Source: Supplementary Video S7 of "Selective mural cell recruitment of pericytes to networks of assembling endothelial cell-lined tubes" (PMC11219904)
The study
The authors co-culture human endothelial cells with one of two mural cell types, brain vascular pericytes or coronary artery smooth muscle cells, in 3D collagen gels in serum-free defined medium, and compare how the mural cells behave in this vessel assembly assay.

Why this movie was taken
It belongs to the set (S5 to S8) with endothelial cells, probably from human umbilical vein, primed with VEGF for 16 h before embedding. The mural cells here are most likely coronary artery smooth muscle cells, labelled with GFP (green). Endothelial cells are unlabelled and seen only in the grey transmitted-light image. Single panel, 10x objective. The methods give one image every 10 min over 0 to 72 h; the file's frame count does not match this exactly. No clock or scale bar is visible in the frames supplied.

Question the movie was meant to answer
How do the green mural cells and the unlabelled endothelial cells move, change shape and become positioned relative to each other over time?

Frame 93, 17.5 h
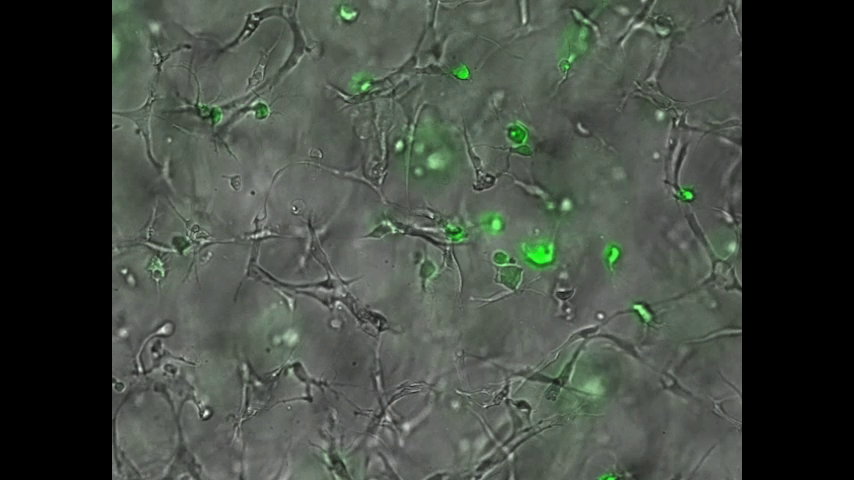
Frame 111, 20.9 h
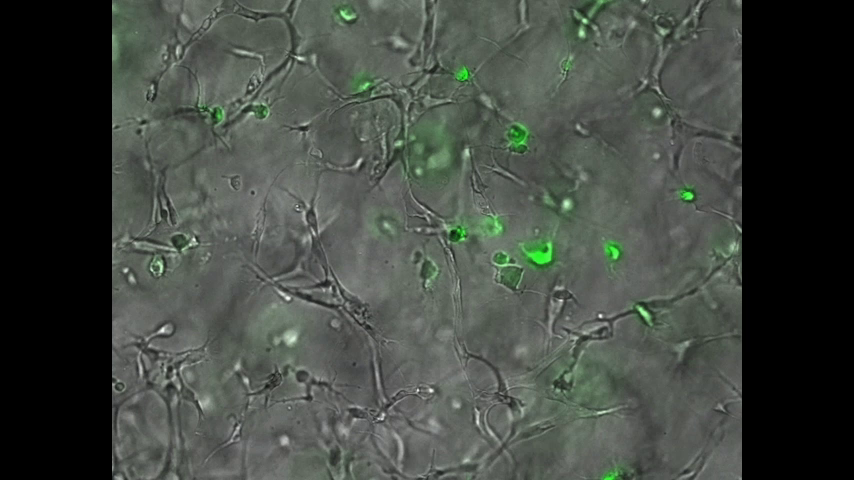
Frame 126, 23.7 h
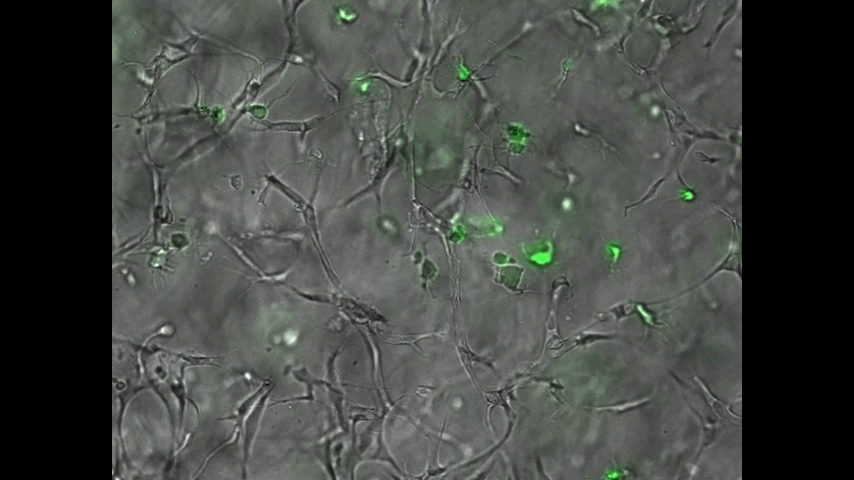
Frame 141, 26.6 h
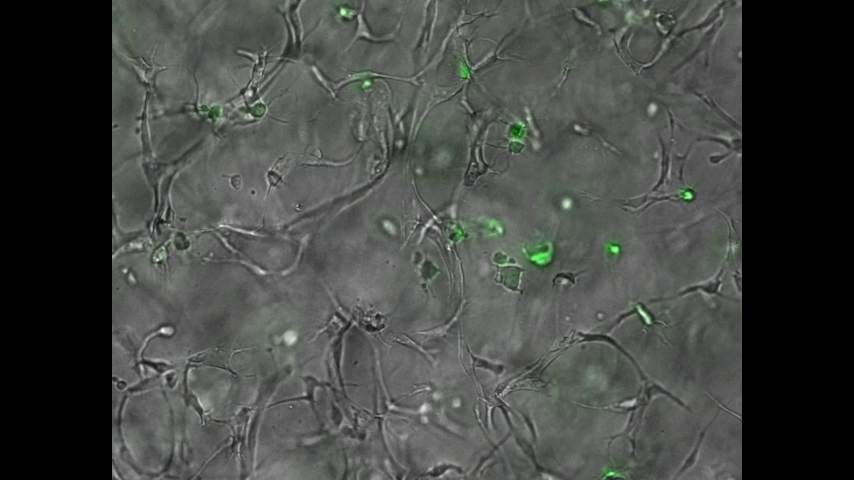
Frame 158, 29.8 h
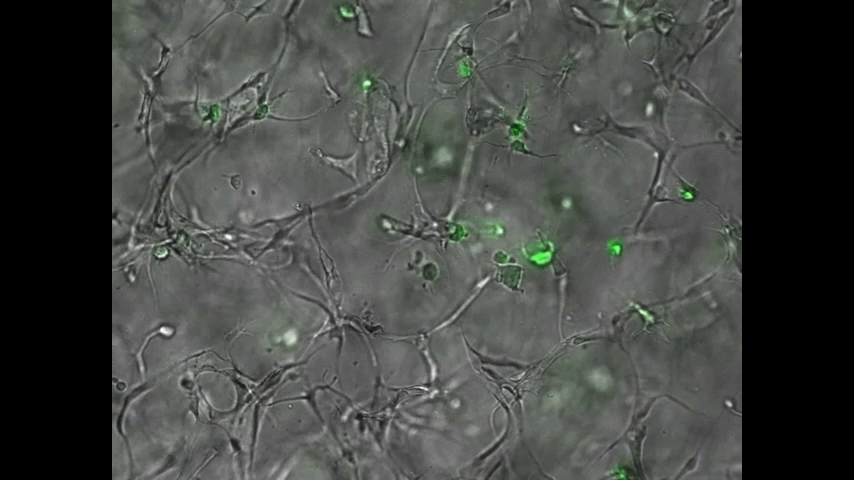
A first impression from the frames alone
A mural cell opens into a cup around a dim round space for about a day, then closes to a compact star shape. Seen: this cell is a solid bright body to about 14 h. From about 16-17.5 h it looks like a bowl, with signal concentrated on its lower side and, by 28.7-35 h, thin rims curving up around a darker space. By 40.8-43.7 h it is compact again with radial spikes, as an endothelial cord arrives. The notes call it only a fixed body. Inference: it may hold a large vacuole, cup around or engulf a rounded unlabelled cell or debris, or spread as a curved sheet on a local gel surface. Cupping around an object would be a form of mural activity that a position or elongation score misses. Saturated GFP and depth overlap could mimic a cup.

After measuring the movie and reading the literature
One stationary muscle cell becomes a temporary bowl
One vessel-wall muscle cell that stays in place in a gel opens from a solid ball into a bowl for about 20 hours and then becomes compact and spiky again, with nothing seen to be swallowed; the cause is untested.

What cannot be tested comes first: there is no z-stack and no marker for membrane, collagen, fluid or dying cells, so the cause of the bowl is open. What is seen is one cell in this movie. The brightest GFP cell is solid for about 12 h, empties from its upper side between frames 68 and 80, and from about 15 h is an open U with a bright body below and two upright rims. In the kymograph the rims hold their places for roughly 100 frames. They fade at 35-39 h, leaving a compact cell with spikes.

Rim depth is zero to frame 61 and 9-21 grey levels from 73 to 169. Against it, the same score reaches 7-14 later, when endothelial processes cross the row, so it supports the onset but not the end; the end rests on images. Blob solidity did not separate the phases, and near-clipped pixels occur in both. The field-wide loss of green at frames 121-136 is shared by a static neighbour and follows the bowl by about 40 frames. Tilt or a change of depth remains possible.

Similar shapes occur in 3 of 5 other movies opened, one example each, picked by eye: a Video4 cell that goes from solid to ring to crescent, a Video8 crescent beside a round outline, and a saturated Video3 mass that opens to a U. All are presumed smooth muscle. Single crops of pericyte Videos 5 and 6 show no lasting bowl, though one Video5 cell looks ring-like at frame 60. No denominator was counted, so I claim no difference between cell types.

The simplest account is a rounded cell spreading as a shell on the wall of its own gel pocket (inference, about 45%). A vacuole is the main biological rival. No object was seen to enter or stay in the bowl. An endothelial process crosses at about frames 150-165, and the cord arrives at 215-235, after the rims fade, so neither starts the bowl; a thin process near the cell before onset was not followed.

The paper describes these cells as showing little movement or recruitment; the text passages and Figs 3, 4 and 6 report no bowl. Figs 1, 2, 5, 7 and 8 were not viewed. PMC5088226 already shows smooth muscle cells rounding, spreading and engulfing debris on culture surfaces. What remains new is a temporary bowl shape in a 3D gel: a modest reminder that a cell fixed in place can still be active.

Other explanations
1) Large vacuole or internal hollowing, 20%. For: ring stage in Video4, small dark pocket beside the right rim at frames 93-120. Against: the mature target is open at the top. Untested: no fluid-phase dye.
2) Focus, tilt, clipping or display, 15%. For: 10x widefield, early clipping, composite blue. Against: rims stable for ~100 frames in two display channels; onset precedes the dimming. Untested: no z-stack.
3) Engulfing a cell or debris, 10%. For: smooth muscle cells can engulf debris. Against: 0 objects seen to enter or stay in the pocket in frames viewed every 2-5; an endothelial process crosses at about 150-165, ~70 frames after onset, and leaves. An out-of-focus or transparent object cannot be excluded.
4) Endothelial cells shape the bowl, 10%. For: 1 mass in Video3 opens to a U and flanks a ringed space. Against: in the target the cord arrives at 215-235, after rims faded at 185-205. A thin process reaches toward the target from the upper right before onset (frames 54-80), which counts for this rival and was not followed to its source.

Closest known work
Nearest opened: PMC5088226 (keyword passages): freshly isolated smooth muscle cells in serum round up, then spread by processes or lamellipodia in all directions, and later engulf debris and a dying cell. Same: a rounded smooth muscle cell changes shape after a long delay. Differs: culture surface, serum, native cells, no bowl in 3D. Left as new: only the temporary bowl shape in a collagen gel. Not opened (abstracts): PMC6695441 (phagocytosis by 21 normal tissue cell lines) and PMC12428674 (dead-cell clearance by mural cells), relevant only to rival 3. Searches for concave gel cavities and for mural-cell cups found no match; four searches cannot establish absence from print.

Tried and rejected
Blob solidity as a cup score: failed to separate the phases. Rim depth: supports onset, but is non-specific after frame 181. Dimming as the cause: rejected by timing and by the neighbour ratio. Video8 upper cell (443,44): narrows to an arc while elongating, not counted. A late crescent in a second Video4 cell (frame 280): not followed, not counted. No blinded count by cell type was made, so a smooth-muscle-specific claim is dropped.

